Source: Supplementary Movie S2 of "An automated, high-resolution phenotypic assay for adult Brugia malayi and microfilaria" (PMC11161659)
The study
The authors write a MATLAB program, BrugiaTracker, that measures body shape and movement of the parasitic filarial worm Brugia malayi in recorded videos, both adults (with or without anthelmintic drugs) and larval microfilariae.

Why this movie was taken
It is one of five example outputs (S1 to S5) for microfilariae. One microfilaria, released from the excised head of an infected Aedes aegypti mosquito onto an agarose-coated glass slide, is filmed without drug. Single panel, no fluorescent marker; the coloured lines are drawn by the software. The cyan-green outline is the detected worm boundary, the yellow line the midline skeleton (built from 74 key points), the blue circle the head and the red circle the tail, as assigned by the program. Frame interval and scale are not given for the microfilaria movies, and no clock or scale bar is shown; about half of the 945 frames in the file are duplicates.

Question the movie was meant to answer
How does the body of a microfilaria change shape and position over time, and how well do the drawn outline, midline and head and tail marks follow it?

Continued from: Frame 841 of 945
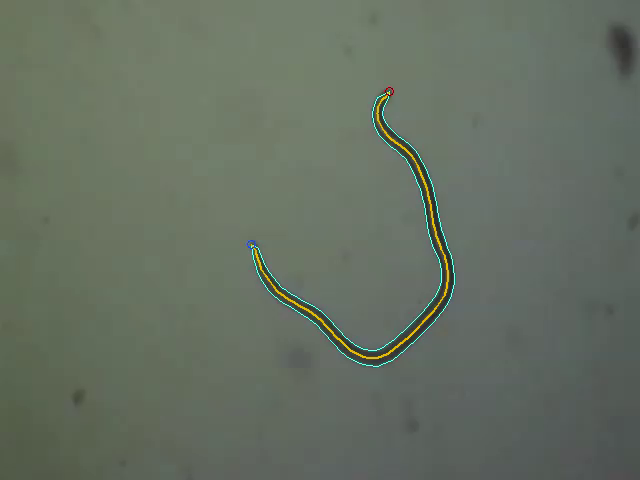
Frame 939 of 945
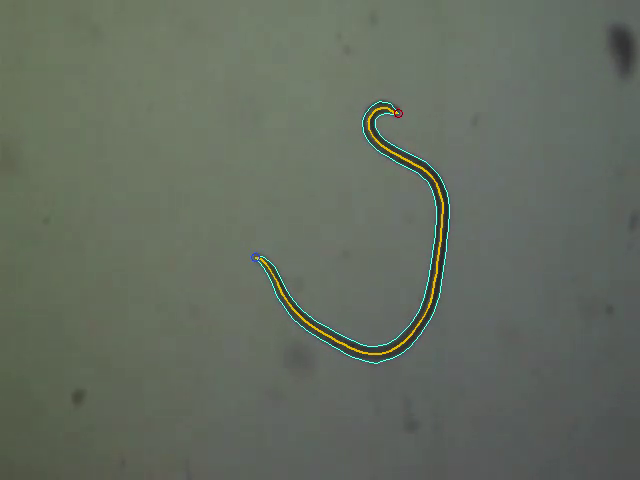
The larva keeps sending bends back from its marked tail, but again gains little ground. The hook I said had succeeded is lost: it opens and flattens into a nearly straight stretch as the tip swings to the other side. That opposite hook holds briefly, then survives as a firm bend about a quarter of body length from the tip, while the tip swings quickly back and curls tightly the original way. Muscle drive there has probably switched sides twice.

Behind it, the shallow bend near the front deepens and becomes the next large turn, sliding back over the agarose. The older turn merges with the one behind into a broad arch. The marked head curls briefly, then straightens as its last bend runs off the end, and is drawn in by only about 2–3%. Thrust is therefore still weak.

Repeated switching at the marked tail favours reversed labels without proving it. Both labels hold, and the midline follows each switch.

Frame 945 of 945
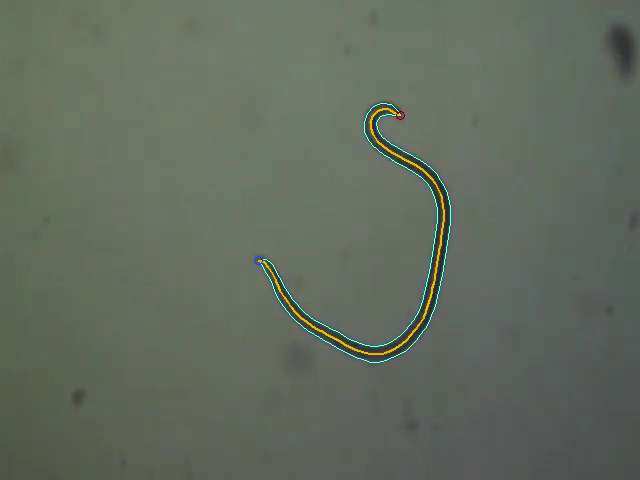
The larva barely changes before the recording ends: it holds the same bends and gains no measurable ground. The tight curl at the marked tail persists, so muscle drive there has probably not switched again, and the movie stops before showing whether this bend passes backward or is cancelled.

The curl and the firm bend behind it slip back over the agarose by less than 1% of body length, while the marked head is drawn in along its track by about 1%. The broad rear arch stays in place between them. This fits a weak continuation of the slipping crawl, but it is too small to show wave travel on its own.

The labels and midline hold. The interval adds nothing about which end is the head, so reversed labels remain likely from the earlier tip switching but unproven.

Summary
The larva bends by shortening longitudinal muscle on one side of a pressurised body while the other side relaxes; bends passed along the body push against the agarose. For most of the movie they start at the marked tail and run toward the marked head, so the larva crawls with its marked tail in front. Early on (frames 1–57) the body threads through nearly fixed bends, and about four-fifths of the wave's travel becomes progress. A short reversal interrupts this at about frames 57–79. Slip grows by frames 155–225, when the wave also pauses. The wave reverses from about frame 225 to 313, mostly folding the body, then turns round, with a bout of good grip at 331–353. Another brief reversal at about frames 431–450 stalls the crawl, which has resumed by 469. From then on progress falls steadily, to about one-seventh of wave travel at the end. The leading tip switches sides repeatedly; some swings become travelling bends, while others are cancelled (frames 225, 399, 445, 813). Six alternating bends at the start become a few broad turns, mostly to one side, plus a leading hook by frame 945. The body gains about half its length along its own curved track, while its centre shifts only about a tenth.

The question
The movie answers the question partly. It clearly shows posture changing from a compact wave (frame 1) to an open, few-bend shape (frames 225, 945) and a deep C (frame 707). The marked tail moves far more than the body's overall position. The midline and outline follow most postures well. They fail at the tightest tips: dark body lies outside the outline at the marked tail around frames 121, 285, 431 and 705–720, and at the marked head around 605–640, so tip curvature and taper are unreliable there. The labels never visibly swap ends, but consistency is not correctness: head and tail are probably reversed. Absolute speed, frequency and distance cannot be obtained without a frame interval and scale.

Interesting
1. The marked tail may be the true head, with searching laid over crawling. It leads, is slightly the thicker end, and changes bending side about 25 times against 10 at the marked head. The companion movies strengthen this. In S1, S3 and S5 waves run mostly from the marked head, and in S1 and S5 that end is clearly the more active; in S4, as here, they run mostly from the marked tail, which is thicker and more active. In all five, the end where waves usually start has the wider outline, though only slightly in S1 and S3. If larvae mainly crawl head first, the program's labels cannot be right in both groups. I am fairly confident; the reversals and possible local curling at the marked head (frame 595) leave room for doubt. Higher magnification of mouth, pharynx and anus would settle identity and larval stage.

2. Waves increasingly travel without moving the larva, especially after frame 499. The wave itself does not fail: relative to the body it runs about 40% faster per frame at the end than at the start. Lost grip or the flatter shape therefore limits thrust more than failure to make waves. I am sure of the slip, less of its cause. Varying agarose stiffness and surface fluid, or adding micropillars, while comparing wave speed with body speed would test it.

3. Bends become fewer, and mean curvature falls by about half, as the wave speeds up. *C. elegans* shows this combination when external resistance is low: longer, shallower and faster bends in thin fluid than on agar (PMC4277086). A thickening fluid film under the larva could thus explain both the broad bends and the slip, whereas simple fatigue would be expected to slow the wave. Changed motor coupling or normal variation remain possible. I am sure of the change, but its cause is a guess from one larva. Longer recordings of many larvae, with surface fluid controlled and the larvae remounted, could separate these.

